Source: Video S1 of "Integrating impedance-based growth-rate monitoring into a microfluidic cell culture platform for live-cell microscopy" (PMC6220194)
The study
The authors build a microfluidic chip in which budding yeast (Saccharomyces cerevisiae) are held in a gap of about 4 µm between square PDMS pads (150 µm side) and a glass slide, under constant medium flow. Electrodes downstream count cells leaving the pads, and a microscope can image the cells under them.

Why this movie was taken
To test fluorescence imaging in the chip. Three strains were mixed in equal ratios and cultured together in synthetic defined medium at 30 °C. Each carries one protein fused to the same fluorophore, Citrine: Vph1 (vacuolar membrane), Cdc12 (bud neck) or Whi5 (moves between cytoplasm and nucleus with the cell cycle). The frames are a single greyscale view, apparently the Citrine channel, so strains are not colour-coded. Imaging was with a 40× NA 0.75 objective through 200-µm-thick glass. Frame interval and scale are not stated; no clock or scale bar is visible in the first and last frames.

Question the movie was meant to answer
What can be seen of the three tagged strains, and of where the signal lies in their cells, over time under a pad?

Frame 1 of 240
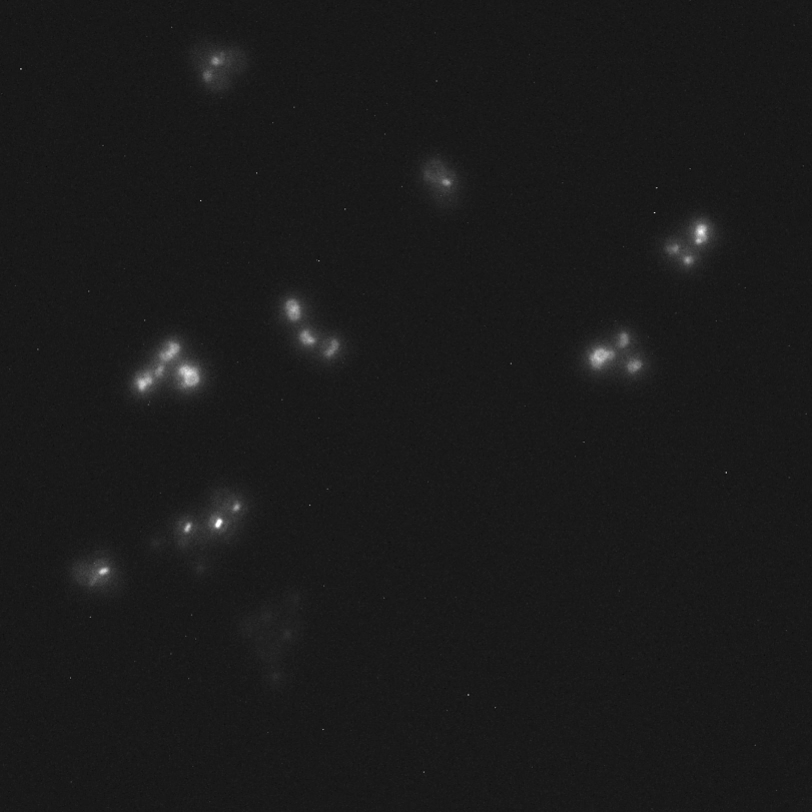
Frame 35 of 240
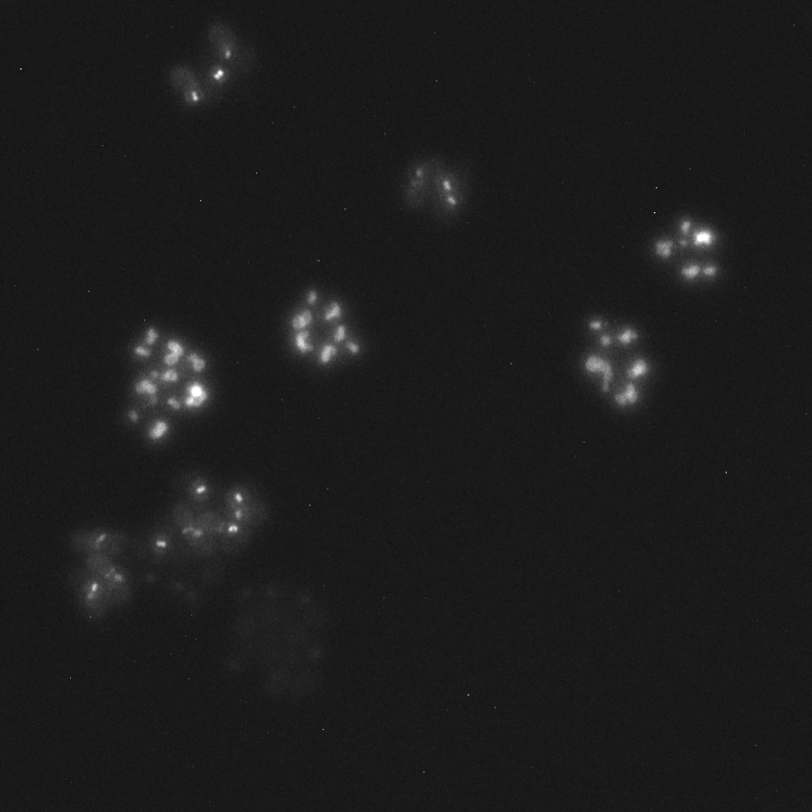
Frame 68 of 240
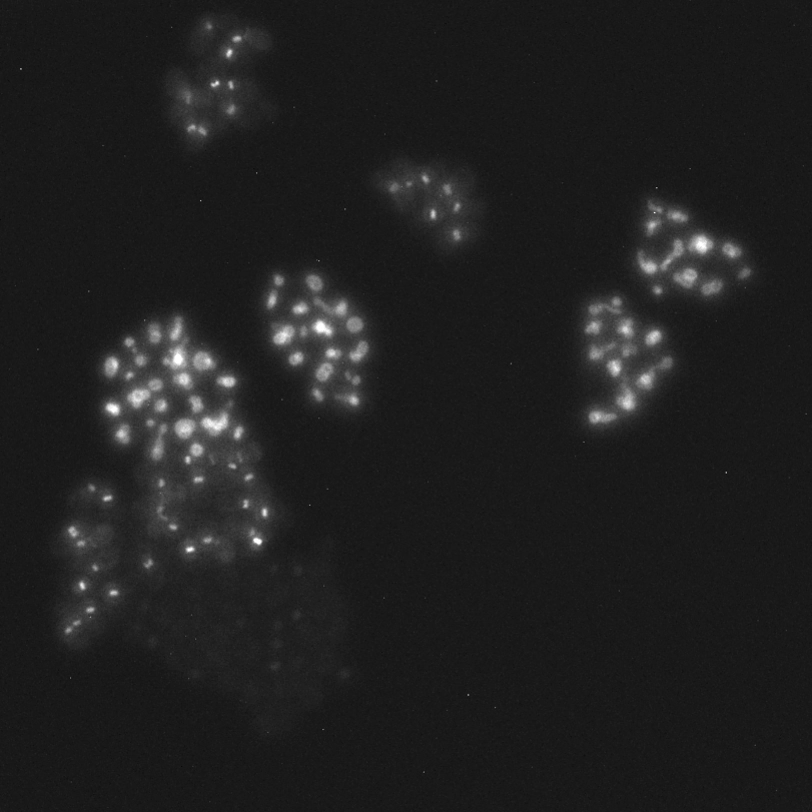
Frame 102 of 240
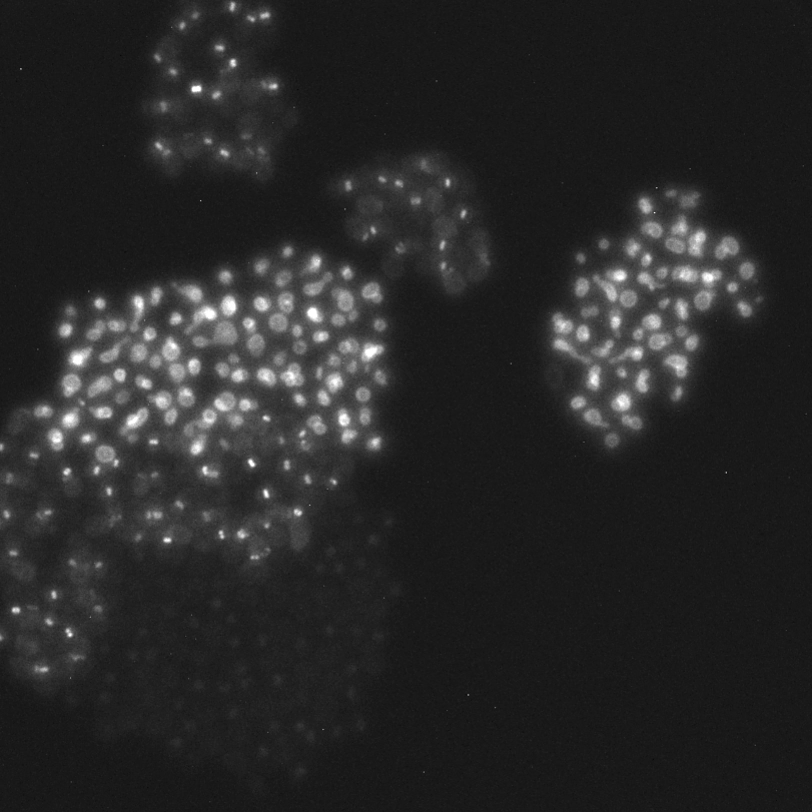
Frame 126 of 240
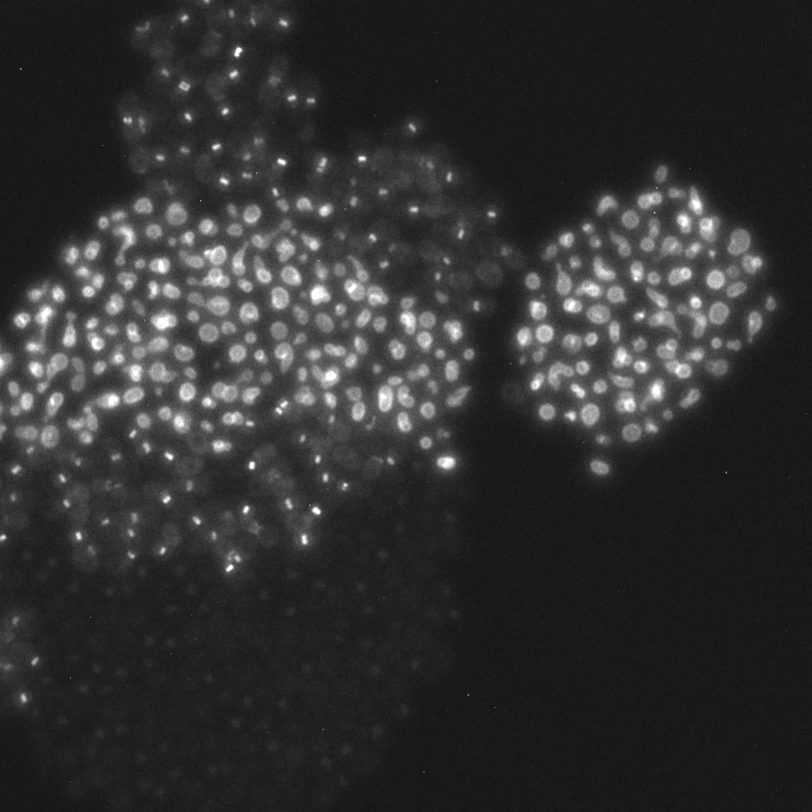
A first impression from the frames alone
The lost mother may be the large-vacuole founder, and a non-dividing dim cell persists afterwards. The vacuole that vanishes after frame 54 sits where the largest lobed vacuole of this group sat from frame 1. The contact sheet suggests it is the same cell. It sent out tails at 14 and 35, became one large round ring at 48, was lobed at 54 and was missing at 61. From about 81 a faint round cell lies at that margin and is carried along without visible division or a vacuole outline, at least to 162 in the close-ups. Earlier notes follow it further. Sudden loss of a whole vacuolar-membrane signal in an apparently older mother would fit death or vacuole rupture. An intact ghost cell that stays trapped could be followed for many neighbour generations. Death, age and cell identity are inferred, and the dim cell could belong to another strain.

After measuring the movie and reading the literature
A yeast mother probably dies, leaving a ghost
One founding yeast cell (one event, in one of four groups) lost its entire glowing vacuole within a single time step, and a faint non-budding body then appeared at the same spot and was pushed along for hours, probably the dead mother.

Death itself was not tested: there is no stain and no full-resolution bright-field, and this is one event in one of four Vph1 groups. What can be tested holds up.

A budding yeast mother normally keeps her vacuole through each division, passing a piece to the bud. The file contains 50 distinct images. The largest vacuole of the lower right Vph1 group can be followed through the first twelve, moving no more than about 20 pixels. Twice it sends out a tail that becomes a daughter's vacuole. In the twelfth image it is lobed with a further extension; in the next, frame 59, it is gone. The group's total signal dips once, from 480 to 437 thousand, while the other three groups rise at every step. Neighbours stay close to their places around a cell-sized gap. The reader identified the lost cell correctly.

The faint body is also real. After subtracting modelled glow from neighbours, the gap reads 3.5, 1.7 and 4.2 in the first three images, which does not exceed the control maxima, then 6.8 at frame 73 and 13.1 at frame 88, then 10.6-13.9. It is followed by eye to the right edge around frame 216, with no bud, neck spot or vacuole seen. The link from frame 126 to 136 is inferred. Its corrected brightness is only slightly above the Whi5 colony, so brightness alone does not exclude that strain; lack of nuclear spots and division argues against it.

The paper's Fig. 6a shows this pad in bright-field. The 3 h panel matches the images just before the loss. The 5 h panel has a dark body on the lower-left margin, in a fluorescence gap, where the rotated movie puts the dim cell. Matching was by eye at low resolution, and a second edge cell is also fairly dark. The passages I read and the supplement do not mention it.

The best reading is sporadic death with a retained corpse, about 75%. The chief rival is that the mother was expelled and another cell took the gap. Old age is not supported. Cause, and whether the vacuole failed before or after the cell, are untested.

Spontaneous death in good conditions is known in fission yeast (PMC5597794), and vacuole permeabilization accompanies drug-induced death in budding yeast (PMC8623074). What remains is one untreated example with a vacuolar membrane marker. The authors' original bright-field around frames 54-73 could settle it.

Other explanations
1. Mother expelled or washed out and a different cell filled the gap: ~14%. For: k12-k14 body not separable from glow. Against: brightening in place over several images, no dim cell seen approaching, the dark body at 5 h.
2. Dim body is a Whi5 or Cdc12 cell: ~6%. For: halo-corrected brightness is only 1.2-1.3 times the Whi5 colony mean. Against: no nuclear or neck spot, no division in the visible stretches, no founder of those strains beside the group.
3. Living, arrested cell that lost Vph1-Citrine: ~4%. Against: whole-organelle loss in one step; dark bright-field body.
4. Focus, drift or exposure artefact: <1%; neighbours and the other three groups are unchanged.

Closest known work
Nearest opened: PMC8623074, drug-treated budding yeast dying with vacuolar membrane permeabilization, seen by CMAC dispersal and Pep4-EGFP release; it states that complete vacuole disruption is usually associated with necrosis. Same: vacuole failure with death in S. cerevisiae. Differs: drug induced, lumenal markers. PMC5597794 (opened): fission yeast lineages tracked to spontaneous death in favourable media; same setting, no vacuole marker, many cells. PMC3493551 (opened): budding yeast mothers tracked to death under columns; aged cells, not vacuolar markers. By abstract only: PMC4175738, PMC8176713, PMC7542719. What is left as new: one example of abrupt loss of a vacuolar membrane marker in an untreated, dividing mother with a retained dim body; not found in searches 23-25, 28-30, 34, 35, 37, 38, which match titles and abstracts only.

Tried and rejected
Focus, drift, exposure: rejected. Duplicate frames: present, do not create the event. Neighbour glow as the whole dim body: rejected from k15, not rejected at k12-k14. Fixed dust as the dark bright-field spot: no matching spot at 3 h relative to the dust mark beside the colony (by eye). Old age: unsupported. My earlier statement that the ghost is about three times brighter than Whi5 cells is withdrawn: it used values with neighbour glow; the corrected ratio is about 1.2-1.3. Computed figure registration not possible (figure files not in the sandbox). No systematic search for other ghosts or losses after k13.

